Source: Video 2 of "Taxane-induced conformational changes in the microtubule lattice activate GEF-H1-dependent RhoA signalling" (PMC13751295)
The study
The authors use cultured cells and purified proteins to ask whether drugs that stabilize microtubules affect RhoA signalling and the actin cytoskeleton in non-dividing (interphase) cells, comparing different microtubule-binding drugs.

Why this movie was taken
It is one of a set of live recordings of actin before and after drug addition; a companion movie shows the same cell line given paclitaxel, a taxane. Here, MDA-MB-231 human breast cancer cells stably expressing Lifeact-mCherry (label LifeAct-mCh), a live marker of F-actin, are filmed by spinning disc microscopy at 37 °C. Single panel, shown in inverted grey: darker means more marker signal. Cells are imaged for 10 min untreated, then 10 µM discodermolide, a microtubule stabilizer that binds the taxane site, is added; from then on the frame has a blue border and '+DDM'. The clock is hh:mm and runs from 00:00 to 01:10; 36 frames, so about 2 min apart. Scale bar 20 µm. Whether these cells were serum-starved is not stated for this movie.

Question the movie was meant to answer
Do cell shape and F-actin organization change after discodermolide is added, and if so, how and when?

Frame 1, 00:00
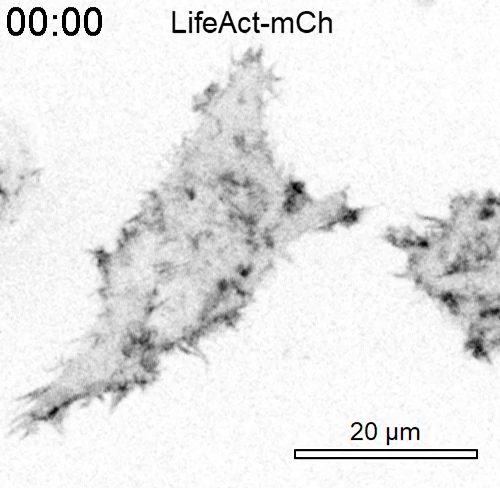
The system is the actin cytoskeleton of an invasive, mesenchymal-type breast cancer cell, and Lifeact-mCherry reports where its filaments are concentrated. In such cells, Rac- and Cdc42-driven polymerization pushes out ruffles and filopodia, while RhoA, through formins and ROCK-activated myosin II, builds contractile bundles. Microtubules, unlabelled here, feed into this balance: in other cells they hold the RhoA activator GEF-H1 inactive, and depolymerizing them releases it and triggers contraction. Stabilizing microtubules might then be expected to keep RhoA quiet, yet the stabilizer paclitaxel also frees GEF-H1 and contracts osteosarcoma cells through RhoA [PMC13559774]. Discodermolide, which binds the same taxane site, will test whether occupying that site is enough.

Before drug, the central cell is spread and elongated, with a long tapering extension at one end, a broader one at the other and a short side process reaching toward its neighbour. Its F-actin is mostly protrusive and cortical: short spikes, probably filopodia or retraction fibres, fringe nearly the whole edge, and dense clusters sit at the process tips and along one flank. Inside, the cell has a faint meshwork with scattered puncta, which could be small ruffles, endocytic actin or adhesion-linked patches, but no thick stress fibres crossing the body. This suggests low to moderate contractility, though a single frame cannot show which edges are advancing. The neighbour has more short bundles, so cells differ at baseline.

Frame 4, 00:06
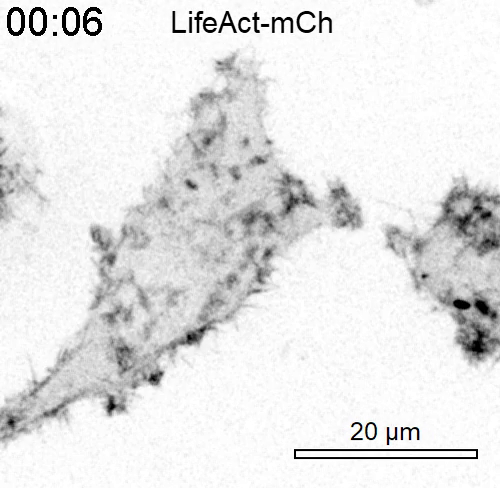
With no drug yet, the cells keep their general form while continually rebuilding their F-actin, and the central cell spreads slightly, which sets the noise level for judging discodermolide. Its area grows by almost a tenth in 6 min, mainly as the flank facing away from the neighbour and the base of the long extension push outward. Patches at its edges and in its interior appear, move or vanish within one or two 2-min frames. That turnover suits ruffling or endocytic actin better than long-lived adhesions and suggests Arp2/3-type branched assembly, though Lifeact cannot identify the nucleator. The side process remodels its spiky tip into a broader, ruffle-like pad without closing the gap to its neighbour, and the long extension reaches out of view. The cell body does not contract, and no thick stress fibres form, in line with modest RhoA–myosin activity.

The neighbour loses some of its short bundles and gathers actin in edge clusters. Its two very intense, smooth ovals could be dense F-actin or Lifeact-mCherry accumulating in vesicles, since mCherry survives in acidic compartments.

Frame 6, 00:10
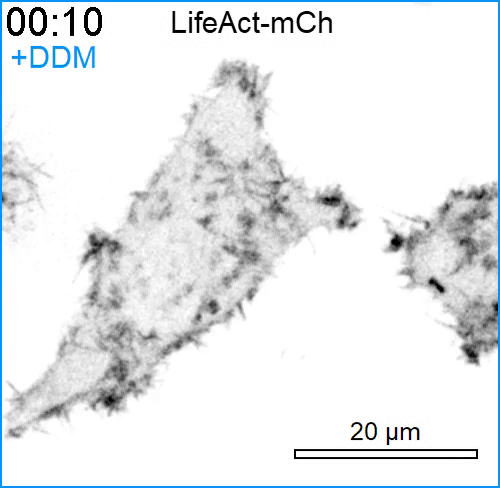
Discodermolide has only just been added, and the actin system still behaves as it did at baseline. The drug may be starting to enter cells and bind microtubules, but any signal passed on to RhoA and myosin has not yet altered shape. The central cell stays spread, with no general contraction and no thick stress fibres. At 00:08, before drug, its spiky side process sends a thin strand that reaches or nearly reaches the neighbour, so brief contact attempts belong to normal behaviour; by 00:10 the strand is gone and the process ends in a two-lobed ruffle. A dense focus near the base of the long extension broadens into a spiky cluster. The neighbour's facing process builds a spiky actin burst by 00:08, then condenses to a compact focus, a cycle that began before the drug.

The end of the long extension is now in view, which could be slight retraction. The cleaner background after addition makes intensity comparisons unsafe. The neighbour's intense ovals seem to shift by microns within minutes, which favours vesicles over anchored F-actin.

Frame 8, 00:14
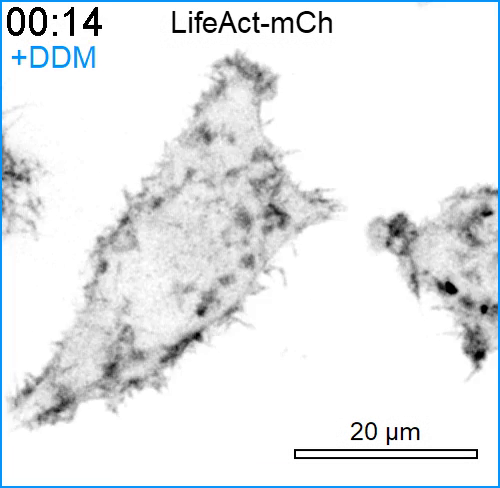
The neighbour may be showing the first sign of raised contractility, about 4 min after discodermolide: its process facing the central cell swells into rounded lobes at 00:14, after a spiky focus at 00:10 and a ragged tuft at 00:12. The outermost lobe, 2–3 µm across, is smooth and faint in Lifeact, while the one behind it has an actin-rich rim. This resembles a bleb, where myosin-driven pressure lifts membrane off its cortex before actin reassembles beneath it. RhoA–ROCK signalling commonly drives this, but RhoA is not measured here, and a folded ruffle or macropinocytic cup remains possible from one frame.

The central cell has not blebbed or rounded. Its side process loses its ruffle, becoming a spiky tip about 2 µm shorter, and its long extension ends in a blunter, actin-rich pad. Both could be early retraction, but similar remodelling occurred before drug. No thick stress fibres have formed.

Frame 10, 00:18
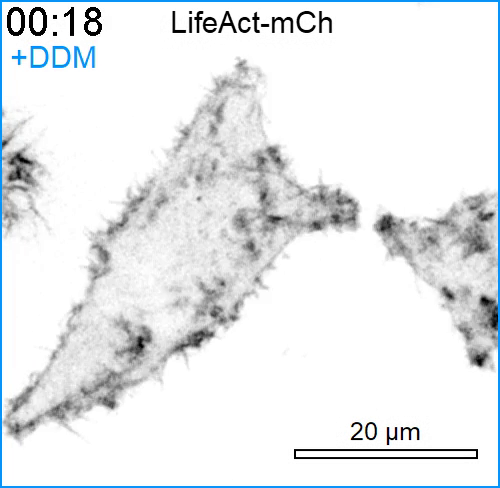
Eight minutes after discodermolide, protrusion still dominates and the cells show no sustained contraction. The central cell rebuilds its side process: by 00:16 the spiky tip gains a dense actin tuft that almost meets a tuft on the neighbour, then at 00:18 it becomes a blunt, patch-filled pad about 1.5–2 µm further out than at 00:14. This probably reflects renewed Rac/Arp2/3-type assembly, and it weakens my suggestion that this process had begun to retract.

The neighbour's rounded lobes are replaced by a ragged, actin-rich ruffle within 2 min, then by a compact focus at a tapering tip. A bleb could be recovered that quickly, but no others follow, so the 00:14 lobes are poor evidence of raised contractility.

The central cell's interior loses more of its fine meshwork, leaving a pale oval, probably over or beside the nucleus. Focus could contribute, but the edge stays rich in actin. The broad end tapers and loses much of its dense rim, while a thin strand lines one flank of the long extension. These could be early polarity or tension changes, but the area is unchanged and no thick stress fibres form, so a drug effect on RhoA–myosin is not yet distinguishable from baseline remodelling.

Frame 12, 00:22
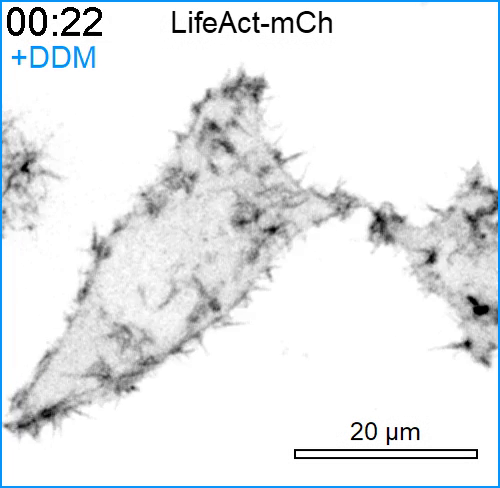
Twelve minutes after discodermolide, the cells have shifted toward finer, spikier actin, but still without whole-cell contraction. The central cell's side process loses its blunt pad by 00:20, tapering to a tip with a short spike, and by 00:22 a thin strand seems to touch the neighbour's spreading actin tuft. The strand is probably a filopodium, since the spike came first, though a fibre left as the pad withdrew is possible; no dense junctional actin marks stable adhesion.

The broad end regains a dense, spiky actin rim, but its tip now sits about 1 µm behind its 00:18 position and nearly 2 µm behind 00:14, so its thinning was followed by a small net withdrawal, not much larger than its earlier fluctuations. The strand in the long extension condenses into a darker bundle near its tip, and thin curved filaments appear in the body. These could be early RhoA–formin/myosin bundling, but the curves do not look like taut stress fibres. Cell area and width barely change, so contractility has not clearly risen.

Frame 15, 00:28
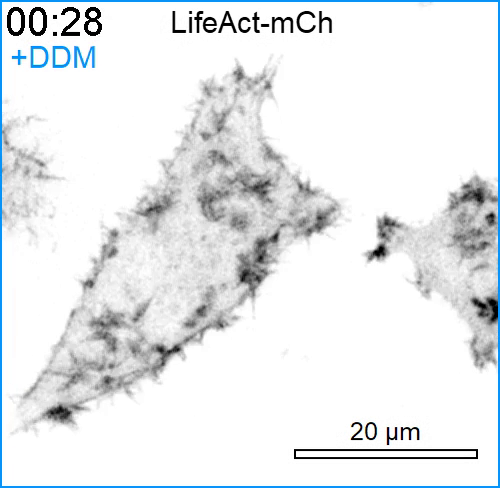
Eighteen minutes after discodermolide, the central cell still builds protrusive actin, but its edges show the first hints of tension. Its contact with the neighbour is gone by 00:24, so the strand made no lasting adhesion. The side process makes a dense tuft, spreads it into a ruffled pad by 00:26, then settles into a blunter wedge about 2 µm shorter than at 00:22. The neighbour's facing process thins to a neck with compact actin foci, probably a local withdrawal.

Inside the central cell, curved actin patches near the side-process base form a partial ring by 00:28, perhaps a dorsal ruffle or macropinocytic cup, favouring branched assembly over stress fibres.

The dark bundle and curved body filaments of 00:22 do not persist, weakening my suggestion of early bundling there. Instead, a thin, straighter filament line runs along one flank of the long extension, and the edge beside the broad end becomes concave. Both could reflect modest RhoA–myosin tension, but the body has not clearly narrowed, so local retraction is equally plausible.

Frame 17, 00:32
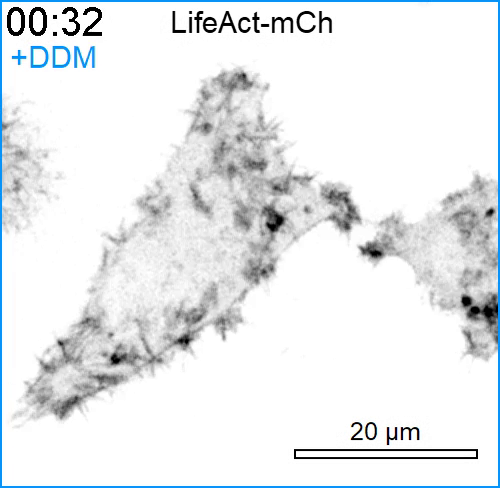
Twenty-two minutes after discodermolide, protrusive assembly still outpaces any contraction, although one flank begins to move inward slightly. The central cell's side process turns its blunt wedge into a fan of spikes by 00:30, then a dense ruffled pad about 2 µm further out, reversing the shortening seen at 00:28. A faint strand again approaches the neighbour, whose facing process swells into an actin-rich lobe and then condenses.

The partial ring breaks into patches within 2 min, and a compact, ring-like focus appears nearby by 00:32. That brief lifetime fits dorsal ruffles or macropinocytic cups, though uptake is not shown.

The broad end assembles straight bundles at 00:30 that largely fade by 00:32, while spikes fill its concave edge, so that concavity was probably local remodelling. The long extension broadens near its tip and gains short filaments. A smooth arc now spans the lower side of the side process; in other cells, such arcs can reflect cortical tension between adhesions. The flank facing away from the neighbour sits about half a micron further in, most clearly near the extension's base. That is within baseline variation, so without lasting stress fibres a general RhoA–myosin response remains unsupported.

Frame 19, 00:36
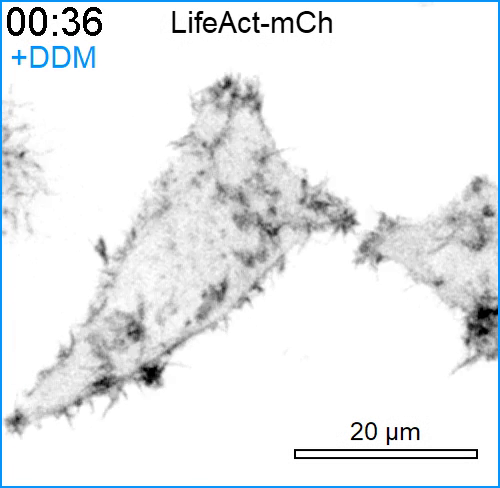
Twenty-six minutes after discodermolide, the central cell is slightly narrower and gathers more F-actin along its flank and at its tips, the clearest hint so far of rising cortical tension. The flank facing away from the neighbour sits about 1 µm further in than at drug addition, and the cell covers about 6% less area; that change is small and one-sided, so withdrawal of that edge is as likely as contraction. Its long extension loses its internal filaments and tapers by about 2–3 µm, ending in a compact actin focus without shortening. The thin line along its other flank, seen in part before, becomes a smoother, nearly continuous bundle with short spikes outside it. Modest RhoA–myosin activity could assemble such a peripheral bundle, but tapering of a polarized process is equally possible. The broad end concentrates actin at its rim and sits about 1 µm further back, within baseline variation.

Protrusive turnover continues: the ring-like focus compacts, then disperses by 00:36, while a flank cluster condenses into an intense spiky knot. Strands bridge to the neighbour at 00:34 but are gone 2 min later, again leaving no stable junction. The neighbour's lower edge collects dense actin, obscuring the former ovals, but neither cell rounds up.

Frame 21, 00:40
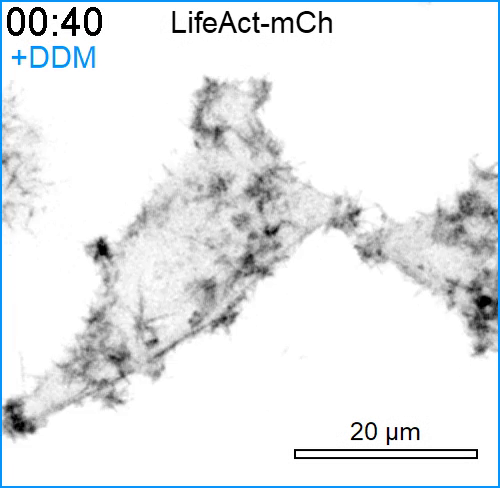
Thirty minutes after discodermolide, the central cell is reorganizing F-actin into a clearer peripheral bundle and dense edge clusters, strengthening the case for rising cortical tension. The line along its flank, previously thin, becomes by 00:40 a darker, straighter bundle in two stretches, with a ruffle-like cluster outside it. RhoA-driven formin and myosin II activity could build this, although RhoA is not measured and the bundle lies at the edge rather than crossing the body as a stress fibre.

The broad end changes from a capped lobe to a two-horned one above a narrower neck, suggesting local tension or uneven protrusion. On the opposite flank, a spike thickens into an intense knot by 00:38 and persists, while the earlier knot fades. The extension tip gains a larger actin cluster, and thin straight bundles radiate inside its base. The side process loses most internal patches but again sends fine strands toward the neighbour, which also gathers actin into clumps. The body remains about 1 µm narrower than at drug addition, but it has not narrowed further since 00:36 as the bundle formed, so general contraction remains unproven.

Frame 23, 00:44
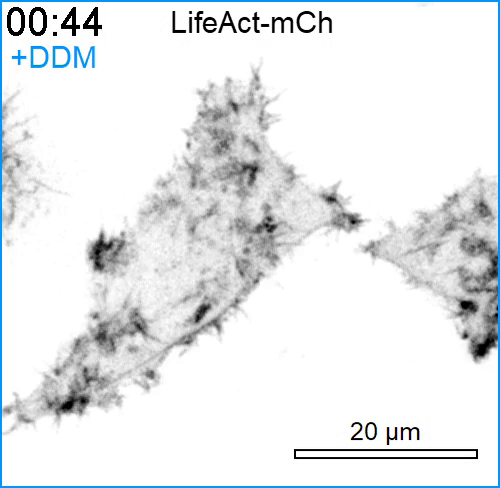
Thirty-four minutes after discodermolide, the central cell keeps its flank bundle while the actin around it turns over, so this is now the most persistent sign of cortical tension. The bundle's two stretches join by 00:42, and by 00:44 they form a thin, smooth arc from the long extension to mid-flank, with spikes and small tufts outside it. RhoA–formin/myosin II activity could maintain it, but so could ordinary tension between adhesions.

The broad end loses its two horns and neck, rounding by 00:42 and then bristling with filopodia-like spikes, so that neck was probably uneven protrusion. The knot on the opposite flank spreads into a ruffle-like fan. The extension's dense tip cluster fades by 00:42; another appears about 5 µm behind it by 00:44, leaving a thin, spiky end that may be starting to retract. Strands reach the neighbour at 00:42 but are gone 2 min later. The neighbour's facing process sharpens and gains fine straight filaments, perhaps from tension. Neither cell body clearly contracts.

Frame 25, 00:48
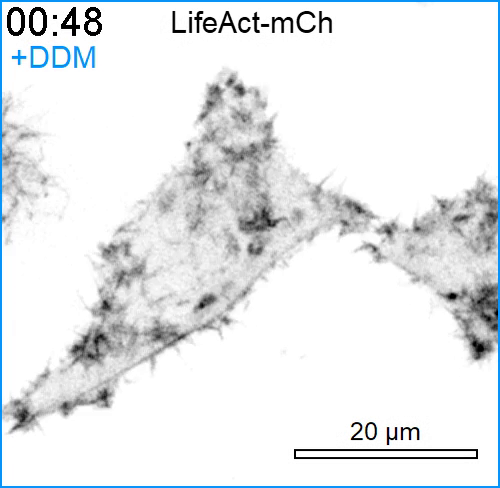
Thirty-eight minutes after discodermolide, the central cell keeps its peripheral bundle while protrusive actin is rebuilt around it, so tension still looks local. By 00:48 the bundle is straighter and darker along the extension's base, and the edge continues as a smooth arc to the side process. Its persistence suits RhoA–formin/myosin II activity, but tension between adhesions would also explain it.

On the opposite flank, the ruffle-like fan breaks into patches and its edge withdraws about 1.5–2 µm, probably as the ruffle collapses rather than as the whole body contracts. The extension rebuilds a dense tip cluster by 00:46 without shortening, so my suggestion of early retraction there was wrong. The broad end loses most spikes, then forms a narrower, patch-filled cap. Body patches give way to a spiky focus and a small ring, showing that branched-type assembly continues.

The side process and neighbour extend toward each other and almost touch, perhaps through a strand. The neighbour's straight filaments fade by 00:46, weakening the case for tension there.

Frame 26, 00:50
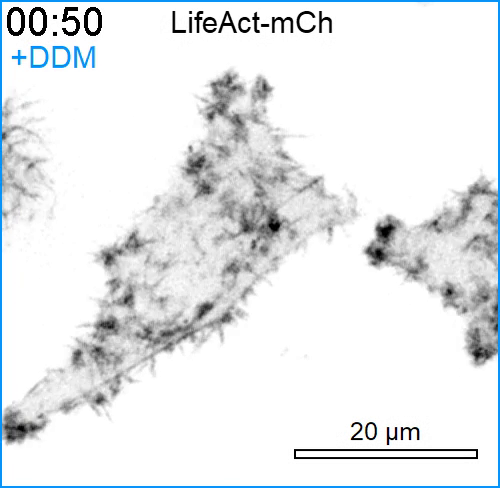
Forty minutes after discodermolide, the central cell shows more straight bundles, and the flank facing away from the neighbour starts to move inward again, by about 0.6 µm on average since 00:48. The peripheral bundle on the other flank persists, and actin just inside it lines up into a second, ragged strand. A new straight bundle about 5 µm long runs from a corner of the side process toward the body. RhoA–formin/myosin II activity could align filaments this way, although bundles at 00:30 and 00:40 proved short-lived, and the moving flank is not the one that carries the bundle.

The side process loses its dense tip actin and withdraws about 2 µm into a faint, blunt edge, while the neighbour's spiky tip condenses into two intense lobes. The near-touch therefore formed no lasting junction. Both changes fit local contraction, but also the ruffle cycles seen earlier.

The broad end splits into two actin-rich lobes, recalling the transient horns of 00:40, so uneven protrusion is likelier than constriction. The spiky body focus condenses beside radiating filaments as the small ring breaks up, and the extension's tip cluster enlarges: branched-type assembly probably continues alongside bundling.

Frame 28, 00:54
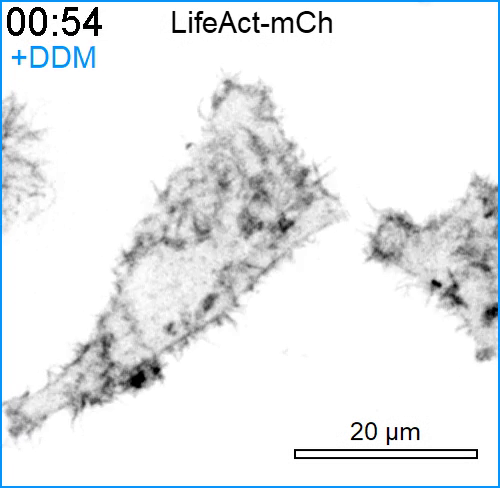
Forty-four minutes after discodermolide, the central cell moves F-actin out of its middle, and the flank opposite the bundle draws in, so the body is now visibly narrower. The body's fine filaments and patches thin by 00:52, and by 00:54 they leave an oval, nearly actin-free zone about 10 µm long, probably over or beside the nucleus. The flank opposite the bundle loses its spiky corner and moves in by about 0.7 µm on average since 00:50, and by 1.5–3 µm around that corner. Mid-body width is about 14.3 µm, against 17 µm when the drug was added, while the bundle flank has not moved. Cortical tension could do this, but one-sided withdrawal also fits a cell letting go of one edge as its ruffles collapse. The shoulder between the broad end and side process fills out meanwhile, which favours redistribution over uniform contraction.

The peripheral bundle persists along mid-flank. Along the extension's base it is no longer distinct by 00:54, where an intense, ruffle-like knot forms as the tip cluster fades. The inner strand breaks into patches and an oval ring, and the straight side-process bundle is gone by 00:52, weakening my suggestion at 00:50 that bundling was increasing.

The broad end's lobes merge, again pointing to uneven protrusion. The neighbour's two intense lobes open into one actin-rimmed lobe, perhaps a ruffle or cup. Neither cell rounds up.

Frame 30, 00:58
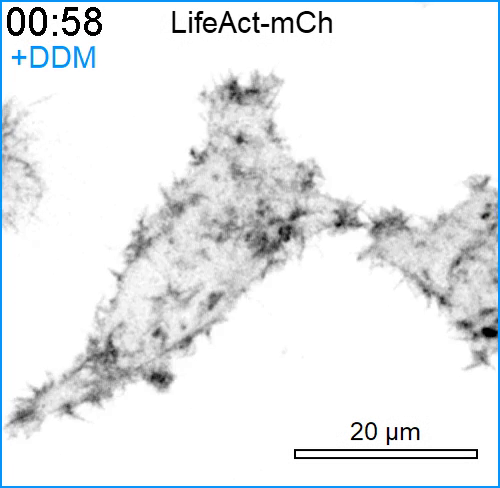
Forty-eight minutes after discodermolide, the central cell redistributes protrusive actin to its tips, and its narrowing pauses. Its side process sharpens from a faint wedge into a narrow arm ending in a dense, spiky focus, while the neighbour turns its rimmed lobe into a ragged edge and then a facing tuft. Their spikes meet or nearly meet by 00:58, but earlier contacts failed within minutes.

The broad end assembles an intense cluster across its neck by 00:56. It shrinks to a small focus in 2 min as dense actin gathers at the cap, turnover too fast for a contractile ring and more like a dorsal ruffle.

The flank drawn in at 00:54 barely moves and rebuilds its ruffles, so withdrawal proceeds in steps with pauses rather than as one steady contraction; the lost width is not recovered. Fine filaments re-enter the actin-poor zone. The bundle again reaches the extension's base as the knot there shrinks, so its apparent loss at 00:54 was probably masking. This local tension still gives no evidence of a strong, general RhoA–myosin response.

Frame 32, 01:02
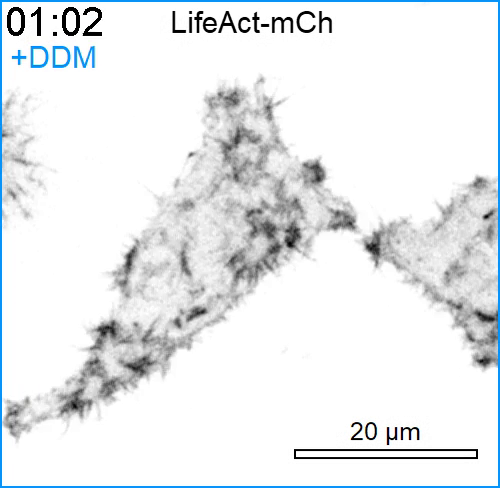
Fifty-two minutes after discodermolide, the central cell is still turning over protrusive F-actin while its outline becomes a little smaller again: it now covers about 16% less area than at drug addition, mostly through the inward step of one flank and thinning of the long extension. Its tension-like structures change as fast as the ruffles. The bundle at the extension's base breaks into spiky patches from 01:00, leaving only a thin line along mid-flank, so it is less stable than my earlier notes implied. The ruffles on the opposite flank condense into a compact strip by 01:00, then a short, darker line with spikes outside. RhoA–formin/myosin II activity could align filaments there, but a collapsing ruffle would look similar.

Near the side process, patches open into a partial ring about 5–6 µm across, probably a dorsal ruffle or macropinocytic cup. Strands bridge to the neighbour at 01:00, but a gap reopens by 01:02. The long extension thins behind its tip while its base gathers actin, and the broad end's cap splits and pulls back by about 1 µm. A slow, uneven loss of spread area with a fragmenting bundle points to edge withdrawal more than to strong contraction. A third cell at the field's edge now shows straighter radial bundles, possibly spikes or local tension.

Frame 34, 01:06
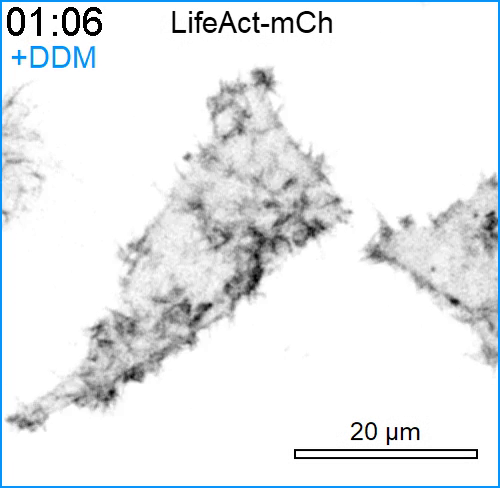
Fifty-six minutes after discodermolide, the central cell concentrates F-actin along its flank near the side process, but rapid turnover still favours ruffling over contraction. The partial ring of 01:02 breaks into patches by 01:04, and by 01:06 a dense, curved, spiky band about 5–6 µm long lies at that flank. RhoA–formin/myosin II activity could compact such a band, but a ruffle folding back is likelier, because small loops and tufts adjoin it and the edge barely moves.

The side process fills the notch beside its knob, becoming a broad wedge, while the gap to the neighbour stays open. On the opposite flank, the dark line loosens into small loops, so it was probably a collapsing ruffle rather than a lasting bundle. Actin thins again over the central body, probably near the nucleus. The broad end regains about 1 µm, reversing its pull-back, and the extension keeps its length. The third cell's straight bundles fade and curve, weakening the case for tension there.

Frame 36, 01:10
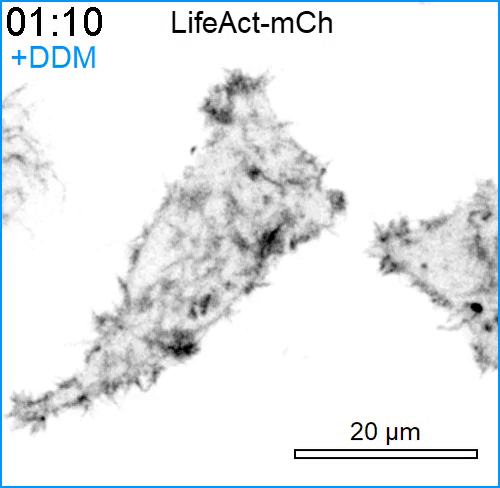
One hour after discodermolide, the central cell is still elongated and attached, and it turns over F-actin at least as fast as before drug, without lasting stress fibres or rounding. It is not unchanged: its outline has stopped shrinking but is about 16% smaller than at drug addition, and the mid-body is about 13.6 µm wide instead of 17 µm, entirely through inward movement of one flank. The dense band near its side process breaks into patches by 01:08 and compacts into a short wedge by 01:10, which supports a folding ruffle over a contractile bundle. Another spiky cluster condenses toward the extension's base, and fine filaments refill the actin-poor zone. A thin, smooth line along the flank remains the best hint of local tension.

The side process sends out filopodia-like spikes at 01:08, then replaces them with a compact knob, while the neighbour's pointed tip becomes a blunt, two-tufted edge. The gap between them remains.

In the companion recording, paclitaxel shrinks a cell of this line by about 40% within minutes and thick edge bundles follow. Nothing comparable occurs here, so discodermolide probably raised RhoA–myosin output little or not at all, and the slow one-sided loss may be ordinary polarity change. Lifeact cannot measure RhoA or confirm drug binding, and one fully visible cell is limited evidence.

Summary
F-actin in these breast cancer cells balances Rac/Cdc42-type protrusion against RhoA–formin/myosin contraction, and microtubules can tilt that balance through GEF-H1. Before drug (00:00–00:08), Lifeact shows a slightly spreading, elongated cell fringed with spikes. Its patches and ruffles turn over within one or two frames, and it lacks thick stress fibres. After discodermolide, this turnover continues. The side process repeatedly cycles between spikes and pads (00:18, 00:32), small actin rings form and break up inside (00:28–00:36, 01:02), and the interior, pale around 00:18–00:34, fills with denser patches later. The clearest possible sign of tension is a flank bundle that strengthens around 00:40, persists in part through 00:58, then fragments from 01:00 to leave a thin line. The opposite flank withdraws in two steps, about 1 µm by 00:34 and about 2 µm more from 00:48 to 01:00, while the shoulder between the broad end and side process fills out. The cell ends about 16% smaller in area but still elongated. Probably, RhoA–myosin output never rose enough to contract it strongly.

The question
Discodermolide causes no abrupt contraction, rounding, sustained blebbing or lasting stress fibres during the hour. Shape does change slowly: mid-body width falls from about 17 µm at 00:10 to 15.7 µm at 00:40, 14.3 µm at 00:54 and 13.6 µm at 01:10, all from one flank. Paclitaxel acts very differently on a cell of the same line in the companion movie: the cell loses about 40% of its area within 2–4 min, respreads by about half an hour after drug, and builds thick edge bundles from about 35–40 min. That contrast suggests that binding the taxane site is not enough to trigger contraction. A likely reason comes from the U2OS companion movies: GFP-GEF-H1 leaves microtubules within about a minute of paclitaxel but stays on them after discodermolide. Independent work likewise links paclitaxel contraction of U2OS cells to GEF-H1 and RhoA [PMC13559774]. The slow narrowing may be drug-related or ordinary motility; a DMSO-treated HT1080 cell also varies by more than 10% in area. This movie has one nearly complete cell, 10 min of baseline, no vehicle control in this line and no readout of drug binding or RhoA.

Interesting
The facing processes nearly or actually touch several times, already at 00:08 before drug and again at 00:16, 00:22, 00:34, 00:42, 00:58 and 01:00, without forming a lasting junction. MDA-MB-231 cells silence E-cadherin by promoter methylation [PMC2907333], so weak adhesion is likely, though contact repulsion could add to it. Imaging membrane in untreated pairs with and without restored E-cadherin would test this.

Short-lived actin rings appear inside the cell (00:28, 00:48, 01:02). They could be dorsal ruffles or macropinocytic cups, with moderate confidence. Fluorescent dextran uptake, z-stacks and Arp2/3 or PI3K inhibition would distinguish them from other rings, and vehicle controls would show whether the drug alters their frequency.

One flank withdraws while the bundle-bearing flank stays still and the shoulder fills out. The cell might be slowly shifting its polarity, perhaps because stabilized microtubules alter local Rac or RhoA signalling; confidence in a drug link is low. Longer baselines, many vehicle-treated cells, a microtubule marker and Rac/RhoA biosensors, and the same measurements after paclitaxel, would test it.

